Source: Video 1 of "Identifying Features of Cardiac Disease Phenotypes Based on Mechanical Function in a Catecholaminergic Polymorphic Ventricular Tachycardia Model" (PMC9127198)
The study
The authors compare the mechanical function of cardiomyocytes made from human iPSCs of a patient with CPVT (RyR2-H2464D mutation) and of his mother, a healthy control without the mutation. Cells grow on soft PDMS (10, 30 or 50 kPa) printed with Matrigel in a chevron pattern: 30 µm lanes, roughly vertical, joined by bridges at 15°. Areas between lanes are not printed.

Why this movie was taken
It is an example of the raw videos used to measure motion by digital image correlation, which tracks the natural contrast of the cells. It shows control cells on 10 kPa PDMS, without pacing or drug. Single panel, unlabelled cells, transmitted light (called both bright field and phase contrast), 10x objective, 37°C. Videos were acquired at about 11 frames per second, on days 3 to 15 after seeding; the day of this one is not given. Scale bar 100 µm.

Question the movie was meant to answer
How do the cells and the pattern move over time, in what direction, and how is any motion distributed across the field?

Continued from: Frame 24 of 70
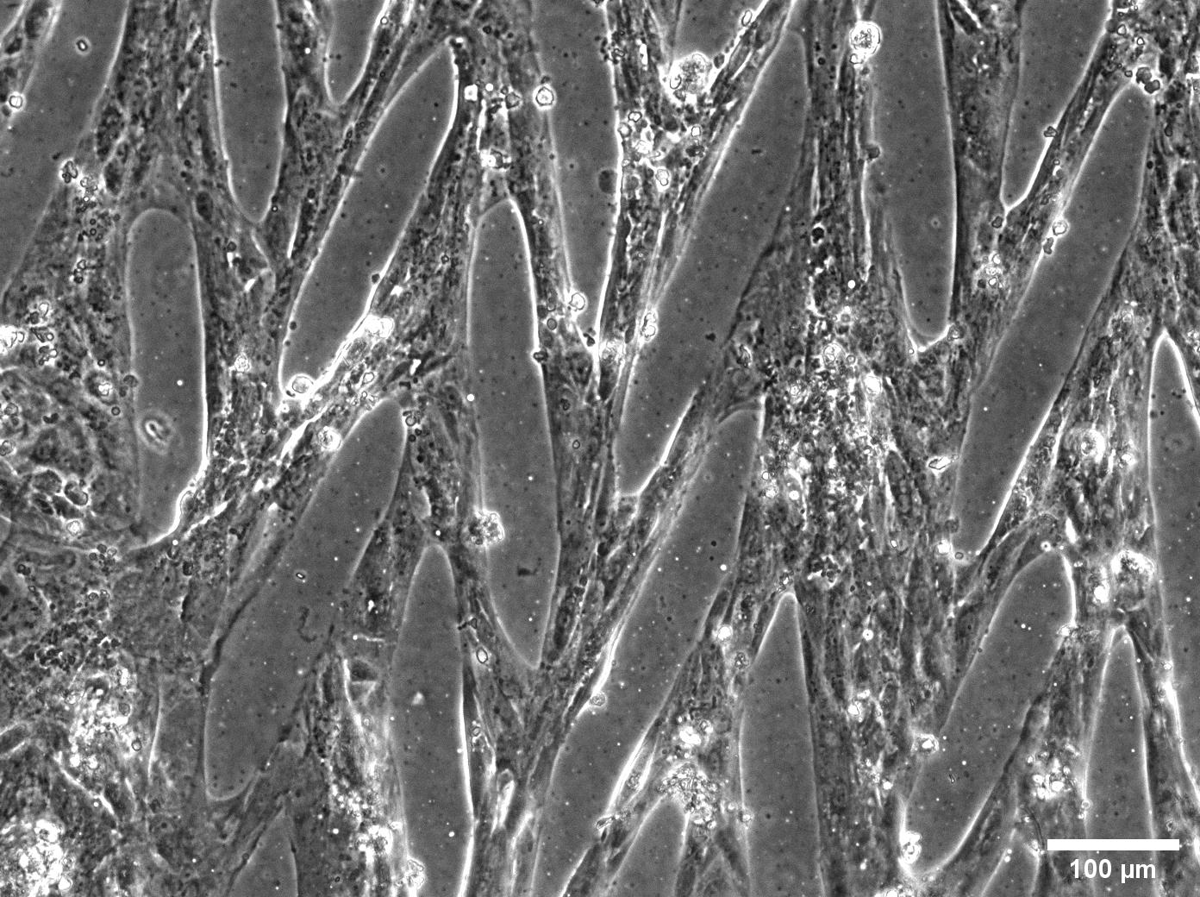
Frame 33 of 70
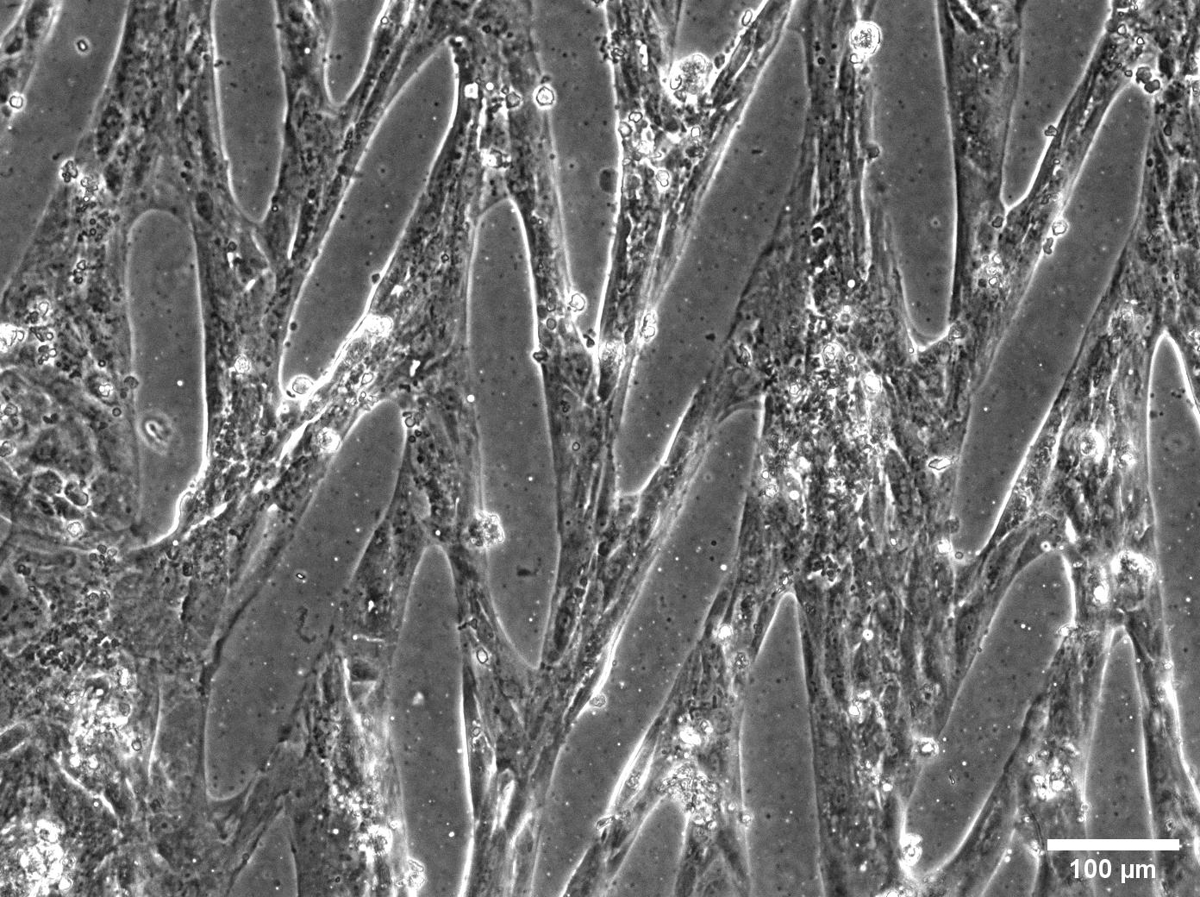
The network loses the last of its recoil within about 0.4 seconds and then stays at mechanical rest, probably diastole. Most lanes have less than 1 µm left to return, but the slowest, such as the tissue at the upper tip of a lower right-hand island, still give back more than 2 µm. A long, slowing tail is expected if calcium removal and the viscous relaxation of cells and gel both lag behind the loss of active force. By frame 30 all parts of the field lie within about 0.2 µm of the positions they held before the beat, so the twitch caused no lasting shift.

Resting tension in the cells is presumably balanced by the gel and adhesions, while low cytosolic calcium keeps crossbridges few. There is no sign of an extra contraction after the twitch, although motion alone cannot exclude small calcium releases.

About 1.7 seconds have passed since shortening began. If the movie opened during relaxation from an earlier, similar beat, a regular rhythm would bring the next onset near frame 35; this remains a guess.

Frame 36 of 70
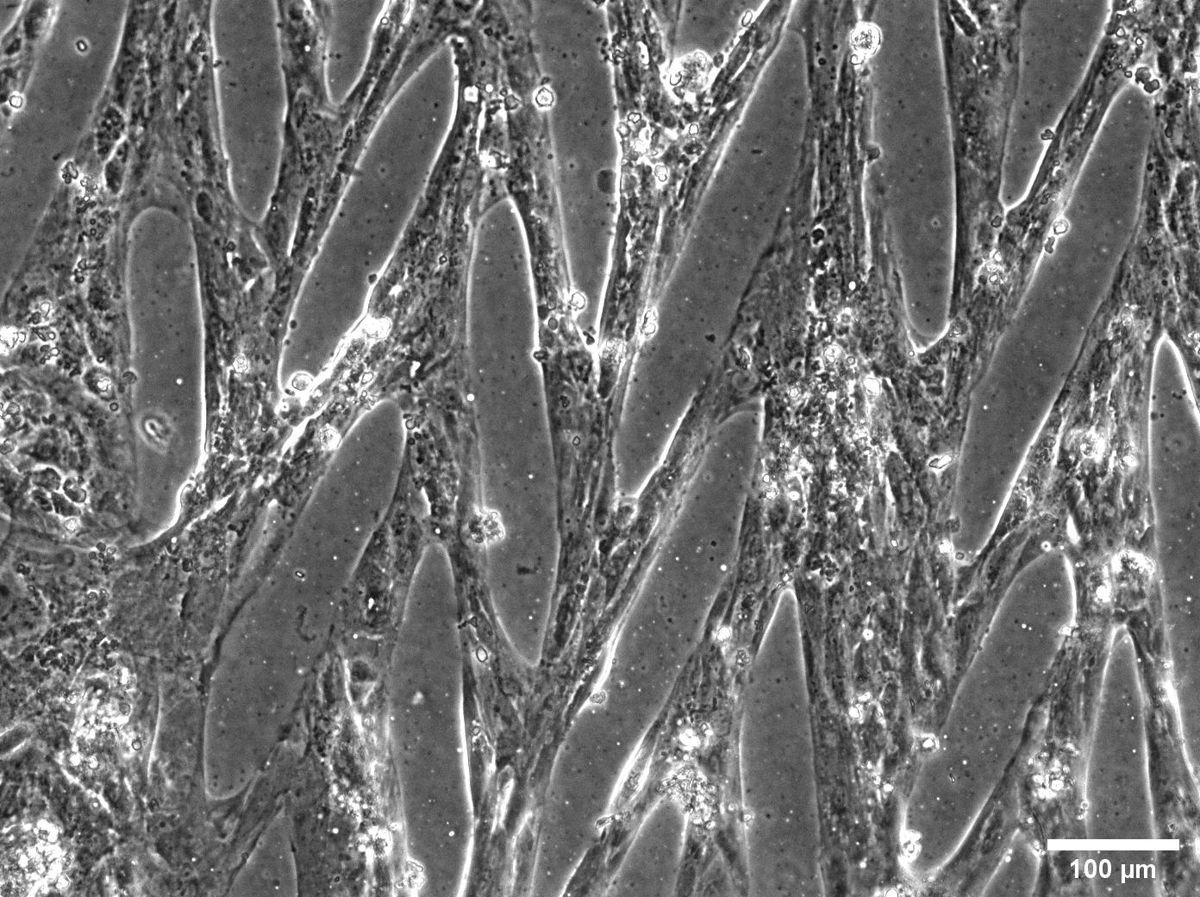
The cells are beginning a second contraction, and its resemblance to the first strengthens the case for spontaneous, repeated beating. They are still at rest in frame 34 and shift by up to about 1.5 µm in frame 35. By frame 36 the corner below the left-hand island, the disordered patch and the neighbouring island-tip cell have moved about 2–3 µm toward the top, while the lane higher up moves about 3 µm the other way. Bare PDMS moves less, again fitting cells that pull on the gel.

The onset-to-onset interval, about 21 frames or 1.9 seconds, implies roughly 30 beats per minute from this single interval. Pacemaker-like cells within the culture probably fired again, and renewed RyR2 calcium release is recruiting crossbridges.

The right-hand lanes join in the same frame, with 3–4 µm of opposed sliding on the two sides of one island. Each lane repeats its own direction from the first beat, which suggests that fixed alignment and adhesions set the motion.

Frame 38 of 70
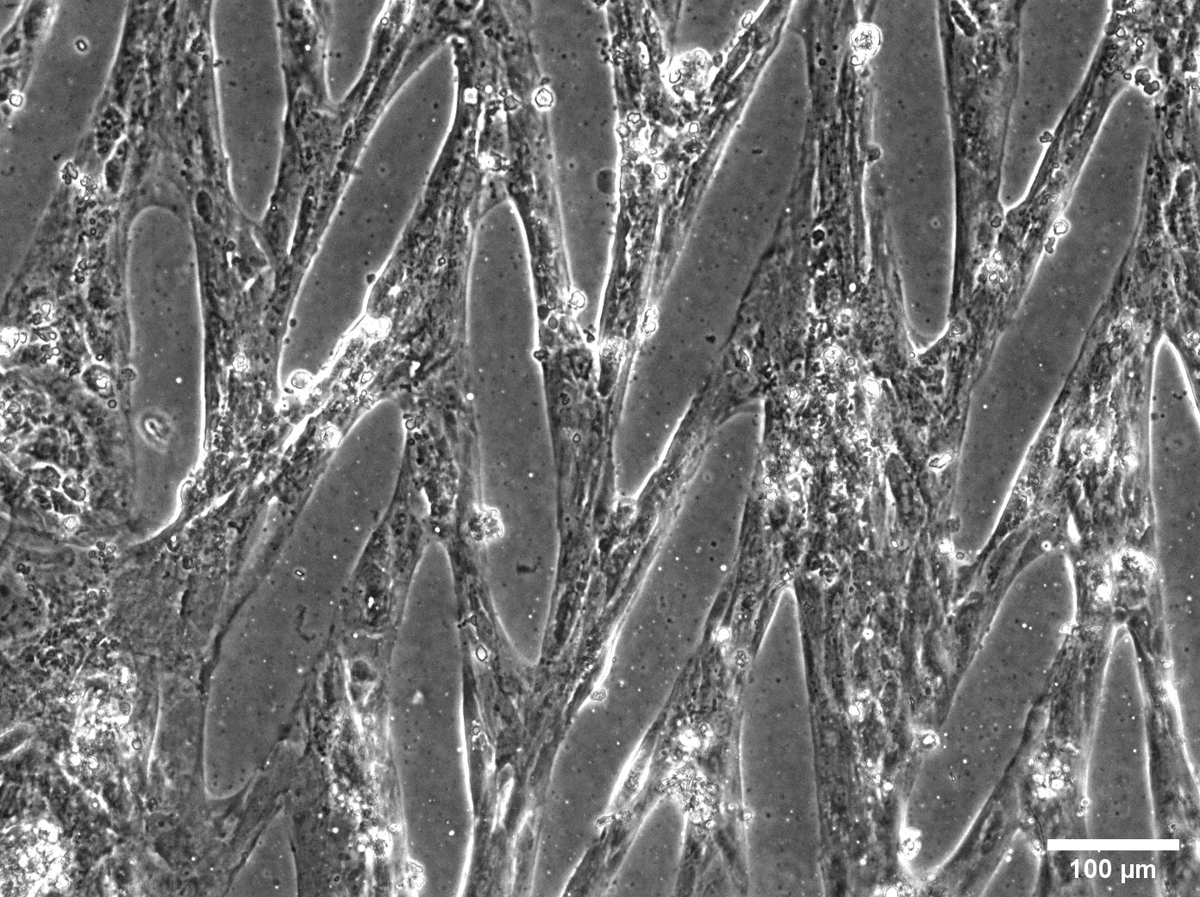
The cells are still shortening in their second twitch, but they slow as they approach its peak. Over about 0.2 seconds, the corner below the left-hand island goes from about 3 to 5 µm toward the top, and the disordered patch's lower part and the neighbouring island-tip cell each add a little over 1 µm. The right-hand lanes gain as much: tissue beyond one island passes from about 3.5 to 6 µm toward the bottom, and its counterpart on the near side adds about 1 µm toward the top.

The fast start followed by slowing repeats the first beat almost exactly. Each beat probably meets a similar balance between crossbridge force and the load from gel, adhesions and neighbouring cells. Cytosolic calcium is probably already falling, although bound crossbridges keep up the tension.

The same stretches of lane move most, and the same ones move least, as in the first contraction. That points to lasting local causes, such as fixed alignment, balanced pulling or weaker cells, rather than chance variation in one beat.

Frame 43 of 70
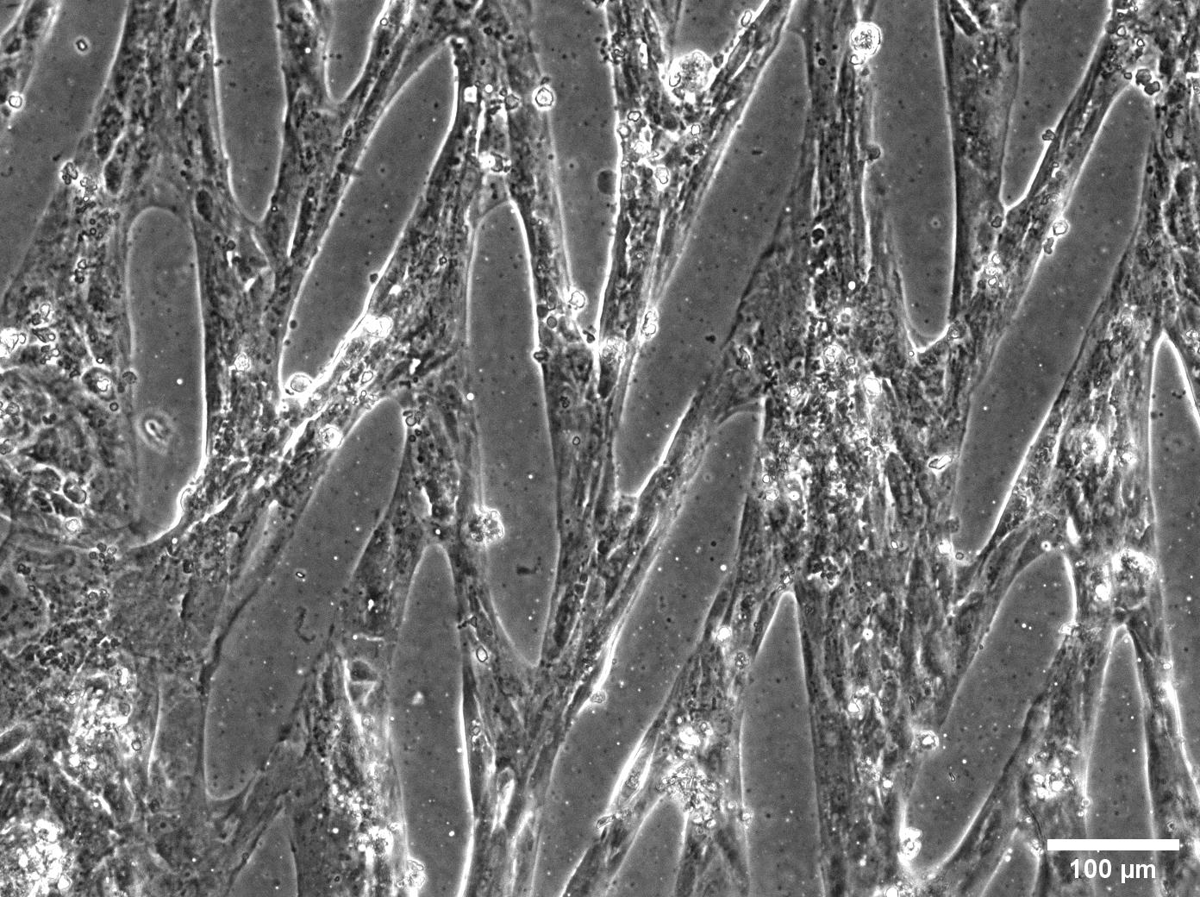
The network passes its second peak near frames 39 to 40, holds briefly and is now relaxing. By frame 43 the corner below the left-hand island has come back nearly 3 µm from its peak, and the disordered patch's lower part and the neighbouring island-tip cell about 2 µm each. Tissue just below that tip has returned only about 1 µm, again trailing. Recoil after a similar hold makes a repeating twitch, rather than a lasting shift, the best reading.

Calcium removal by SERCA and the sodium-calcium exchanger is presumably letting crossbridges detach, so the stretched gel and neighbouring cells pull the tissue back.

The right-hand lanes also recoil by about 3 µm, in opposite directions on the two sides of one island. Some attached round cells there travel only a micrometre or two in the beat, so they probably sit where pulls from opposite directions nearly cancel; a still spot need not mean silent tissue.

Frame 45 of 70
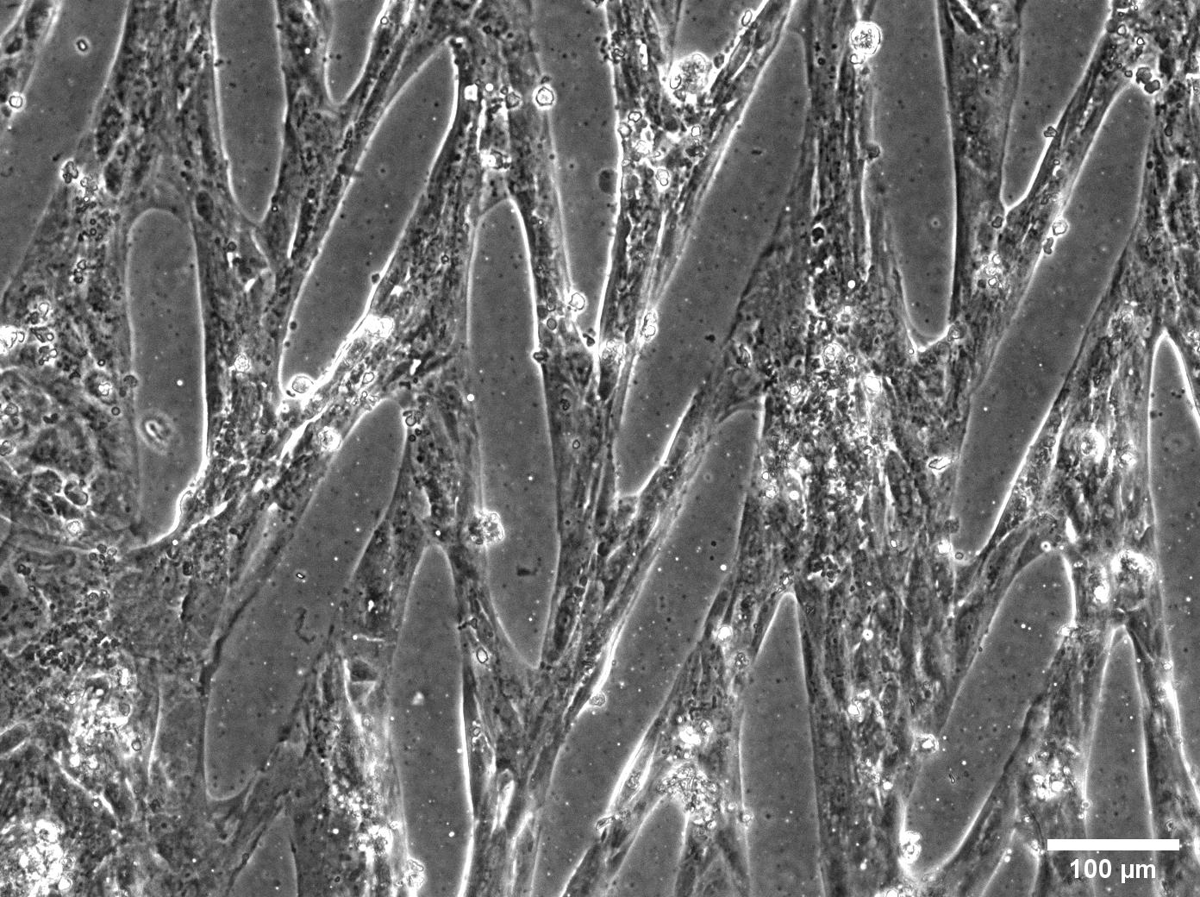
The network is well into the late phase of its second relaxation. Over about 0.2 seconds the round cell at the neighbouring island's tip moves about 1 µm farther from the top, the corner below the left-hand island and the lower disordered patch about 1.7 µm, and the trailing tissue just below the tip about 2 µm. The lane higher up and the right-hand lanes return by 2–3 µm along their own paths, so every region is giving back the strain of the beat. These opposed recoils exclude stage drift.

About a fifth of the average peak displacement remains ten frames after onset, the same fraction as in the first beat. The tissue below the island tip again lags the corner by about 0.14 seconds at half-relaxation. Such reproducible timing suggests that relaxation depends on stable local properties, such as the load from gel and neighbours or the pace of calcium removal. With calcium probably near its diastolic level, few crossbridges should still resist the recoil.

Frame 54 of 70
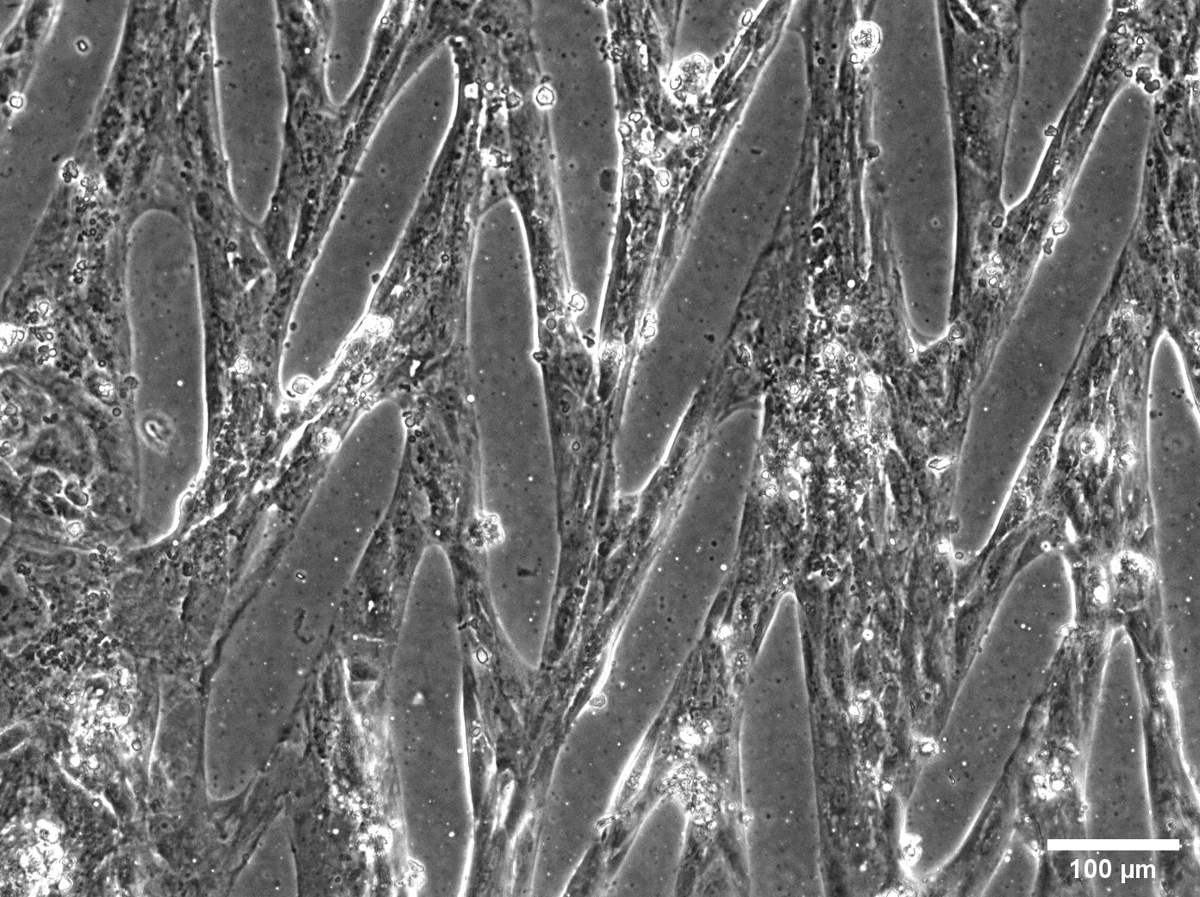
The network settles fully and returns to mechanical rest, probably another full diastole. Residual recoil, under 1 µm in most lanes but more in the slowest, fades over about 0.4 seconds after frame 45. The corner below the left-hand island, the disordered patch, the central band and the right-hand lanes then hold their positions, within about 0.2 µm of where they rested before. Two beats have therefore left the network essentially where it started.

This pause is when RyR2 leak could set off an early, extra contraction; in CPVT cells such events are typically provoked by catecholamines. None is visible in these unstimulated control cells, although calcium releases too small to move the tissue would be missed.

The quiet resembles the rest after the first beat. Pacemaker-like cells, here or outside the view, are probably depolarizing slowly toward threshold. If the 21-frame interval between onsets is regular, the next contraction should begin near frame 56, which would test the rhythm inferred so far from one interval.

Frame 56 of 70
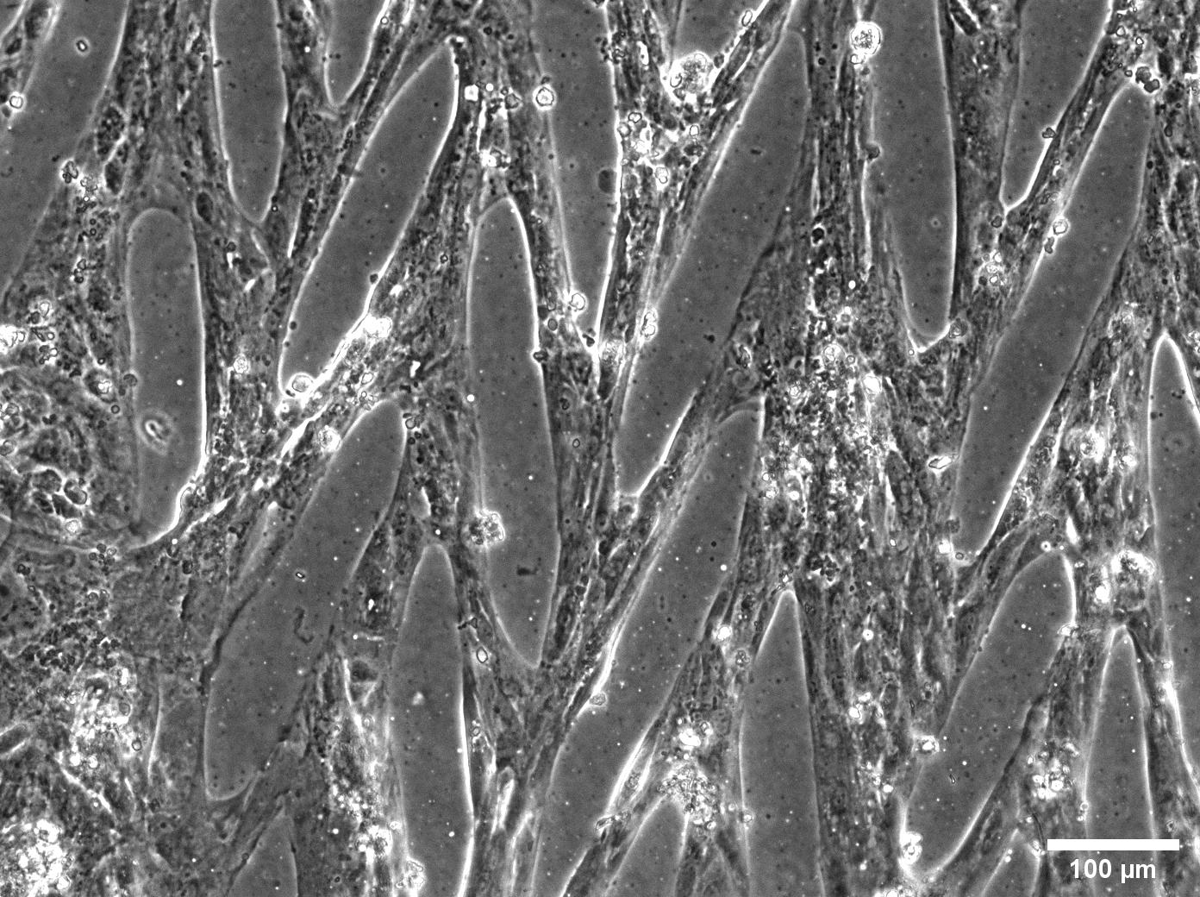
The cells are beginning what looks like a third contraction, on time for the rhythm suggested by the first two. They still look relaxed at frame 55. By frame 56 the corner below the left-hand island and the lower disordered patch have moved about 1.5 µm toward the top. The neighbouring island-tip cell has moved about 1 µm, the same share of its usual excursion, so it starts with them. Bare PDMS nearby moves only a few tenths of a micrometre.

Onsets near frames 14, 35 and 56 give two intervals of about 1.9 seconds, or roughly 30 beats per minute. Such regularity favours a stable pacemaker-like source, here or outside the view, over chance triggered beats, although two intervals are few.

The right-hand lanes start in the same frame, sliding about 2 µm in opposite directions on the two sides of one island, as at the previous onsets. The whole field is again recruited within one frame, as expected if gap junctions carry one excitation through all the lanes.

